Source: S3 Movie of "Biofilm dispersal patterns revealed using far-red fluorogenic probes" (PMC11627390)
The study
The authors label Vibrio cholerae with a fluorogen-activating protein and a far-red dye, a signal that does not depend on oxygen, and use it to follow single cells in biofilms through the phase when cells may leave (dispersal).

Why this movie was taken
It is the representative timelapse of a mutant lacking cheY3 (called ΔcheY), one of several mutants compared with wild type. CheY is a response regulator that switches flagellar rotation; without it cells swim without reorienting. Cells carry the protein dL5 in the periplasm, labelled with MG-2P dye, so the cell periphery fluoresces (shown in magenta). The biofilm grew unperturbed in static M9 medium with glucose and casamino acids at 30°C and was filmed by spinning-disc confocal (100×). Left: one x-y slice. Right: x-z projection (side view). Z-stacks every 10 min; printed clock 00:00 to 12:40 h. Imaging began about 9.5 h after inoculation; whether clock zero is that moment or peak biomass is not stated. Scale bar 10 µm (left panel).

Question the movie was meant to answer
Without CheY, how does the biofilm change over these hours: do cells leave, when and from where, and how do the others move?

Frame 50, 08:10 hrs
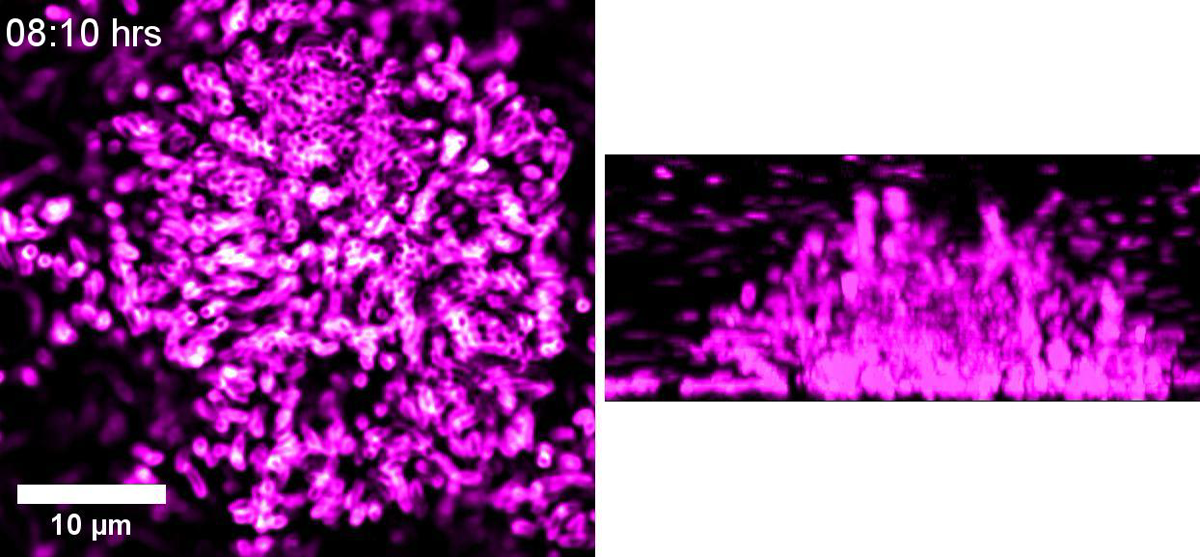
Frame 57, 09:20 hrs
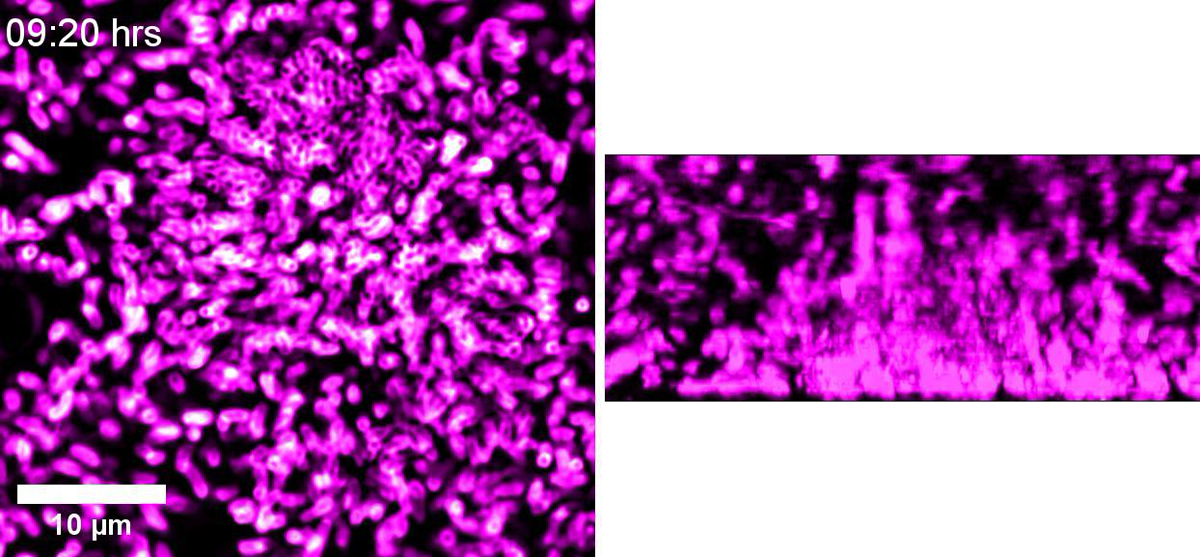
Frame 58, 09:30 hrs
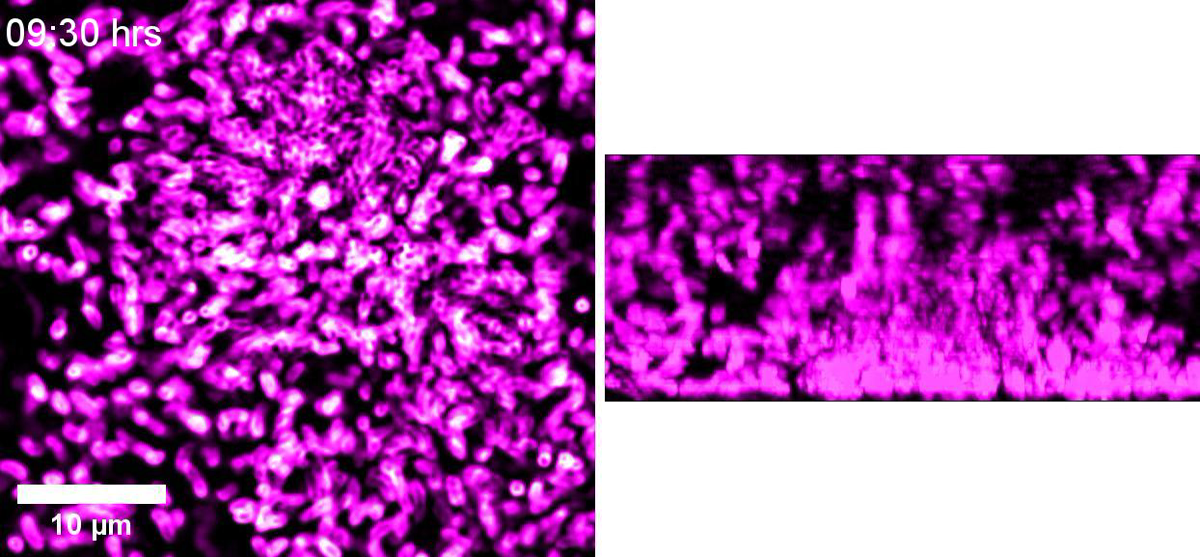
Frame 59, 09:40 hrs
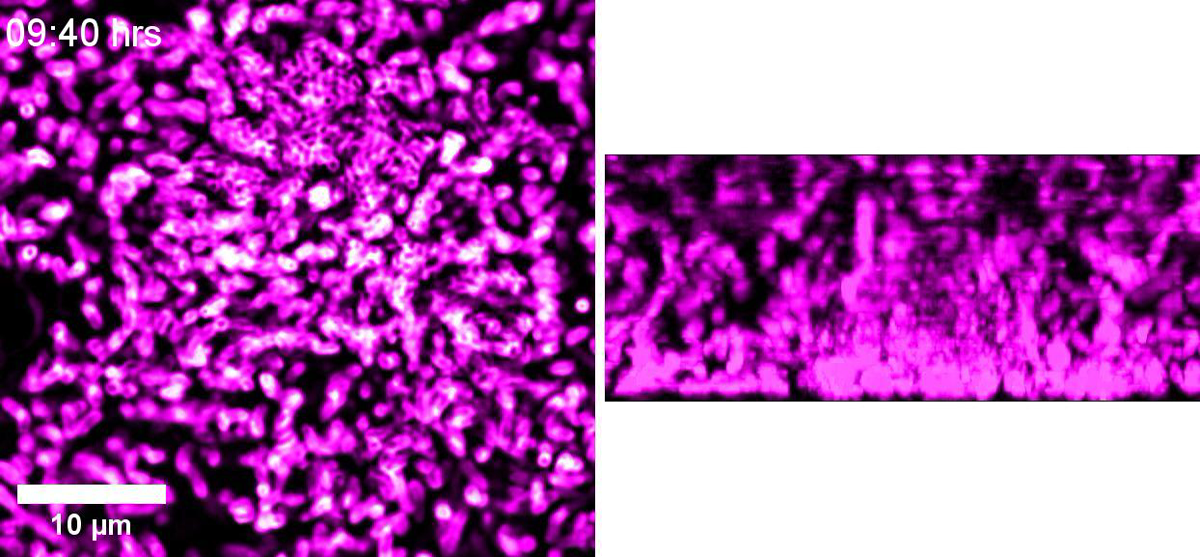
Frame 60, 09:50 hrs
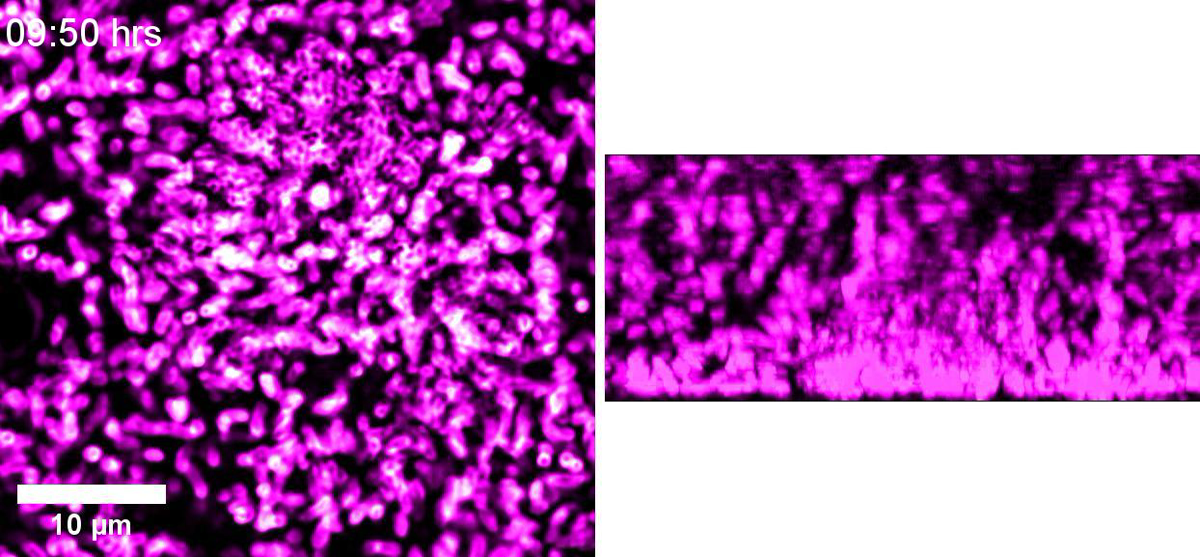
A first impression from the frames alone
A crowd of slow free cells fills the field within one ten-minute interval, with no matching loss from the colony. Seen: at 09:00 (and 09:10 in the notes) the fluid holds only streaks. At 09:20 outlined, multi-plane cell bodies fill it, while the core, rim chain and twin pillars stay put. Division cannot supply this many cells in ten minutes. The notes record similar crowds around wild type and other mutants within about 1.5 h of this clock time, so it is not specific to ΔcheY. Inference: a well-wide switch, such as planktonic cells losing oxygen or energy, slowing and sinking, or the collapse of a swimmer layer held higher up. Stirring, evaporation-driven convection or a temperature step could look the same. The crowd also hides any later escape, so biomass measured after this time would be misleading.

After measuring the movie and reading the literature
Free cells slow and crowd in one step
In five of five late cholera-biofilm movies the liquid changes within about one ten-minute interval from sparse cells to a dense crowd; in four of them fast swimmers clearly give way to slow cells with little loss from the colony, while in the fifth, which lacks a cell-to-cell glue, the colony falls apart in the same interval.

What cannot be tested comes first: the cause. Nothing in these movies reports oxygen, energy or single-cell speed, and there is one movie per strain.

The crowd is real. Between 09:10 and 09:20 the fluid around the cheY colony goes from 4% to 40% bright coverage and stays high. The file loops four times, but the step lies inside the unique sequence. The colony does not jump or empty: central signal 175.9 to 175.3, wider colony about 2% lower. The step appears in 5 of 5 testable movies, at 09:20 to 10:50.

The informative change is in shape. A stack takes one plane after another, so a fast swimmer is caught in one plane as a flat streak and a slow cell in several. In 4 of 5 movies (cheY, wild type, lapG, rbmB) streaks give way to multi-plane bodies, and 0 of 10 pre-step frames overlap the post-step range. Overlaying pre-step frames until they were equally crowded did not reproduce it: 9% taller than wide against 45% in cheY. So the cells slowed. In rbmA they were already partly slow and the change is modest. Peak counts only doubled in cheY, and fast swimmers are under-displayed after top-hat filtering, so how many cells are newly arrived is unknown.

I favour, as inference, a well-wide loss of swimming from oxygen or energy exhaustion. E. coli become immotile and concentrated where oxygen runs out. Strong shared sideways flow was not detected by a test that does detect imposed jitter, but brief or weak flow remains possible. Small colony losses of 2-4% at the step in wild type, lapG and rbmB leave room for some dispersal.

The authors know of the crowd: Methods says planktonic cells appeared at high levels because dispersal began, and masks them. That wording fits poorly, since four colonies had been declining for hours, but it weakens the claim that later biomass misleads. Figs 2-5 do not show the free cells.

One link was not found in the text read. The paper's sudden rbmA loss (Fig 5B) falls, in the 1 rbmA movie, in the interval when the crowd appears: colony 124 to 49, fluid 0.12 to 0.34. The other 4 strains do not collapse. RbmA might decide whether a colony survives a shared event. Against this, loss began a frame earlier, the lost cells may be the crowd, and blocking the motor inhibits wild-type dispersal. The replicate stacks would decide.

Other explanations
1) Bulk flow (convection, bump, lid or temperature): about 0.25. For: one-interval onset, rbmA colony lost. Against: slow state persists, onset differs, colonies did not visibly shift. Shared-drift test, now with a positive control: imposed 2 px plane-wide jitter gave r 0.39-0.76 and 4 px gave 0.63-0.91; real post-step frames averaged -0.08 to 0.11. So strong shared sideways flow during these stacks is unlikely; weak, opposed or brief flow between stacks is not excluded. 2) Burst from the imaged colony: about 0.03 for cheY; it clearly contributes in rbmA. 3) Dispersal of unseen colonies, near the authors' 'initiation of dispersal': about 0.1. Against: colony signal had fallen for hours before the step in WT, cheY, lapG and rbmB, and it does not explain slowing. For: small losses at the step, x-y 131.0 to 127.8 (WT, after 141.6 one frame earlier), 143.4 to 137.5 and on to 126.9 three frames later (lapG), 141.1 to 135.6 (rbmB). 4) Splice, display or focus artefact: about 0.02.

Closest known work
Nearest opened: PMC12541401 (passages): motile E. coli in droplets form a concentrated immotile core where oxygen reaches zero, with neighbouring regions depleted. Same: motile-to-immotile change with concentration. Differs: E. coli, droplets, measured oxygen, no biofilm. Left as new: an abrupt slowing around V. cholerae biofilms in 4 of 5 movies, and one rbmA collapse coinciding with the crowd. PMC7768729 (opened by passages): cheY3 needed for dispersal and the motor inhibitor phenamil blocks WT dispersal, which runs against motility arrest promoting colony loss in general. PMC8079147 (opened by keyword): same imaging lineage, no crowd or settling found. PMC6424402 (abstract only): gamma-proteobacteria eject polar flagella on nutrient depletion; possible mechanism. PMC12806025 (abstract only): bacterial bioconvection plumes; flow rival.

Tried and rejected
Repeated frames: loops only. Focus or stage jump: none detected. Crowding as the cause of the shape change: rejected by density-matched overlay in cheY, WT, lapG, rbmB. Strong shared sideways flow: not seen, test validated with imposed jitter; the first version without control was uninformative. Automatic finder picked frame 68 for rbmA and 66 for lapG; views, coverage and colony signal place them at 66 and 65. rbmA values in a check discarded (wrong scale, 1 um2 mask). A clearing before every crowd: failed in cheY. Absolute cell density not trusted, since peaks may split an outlined cell.

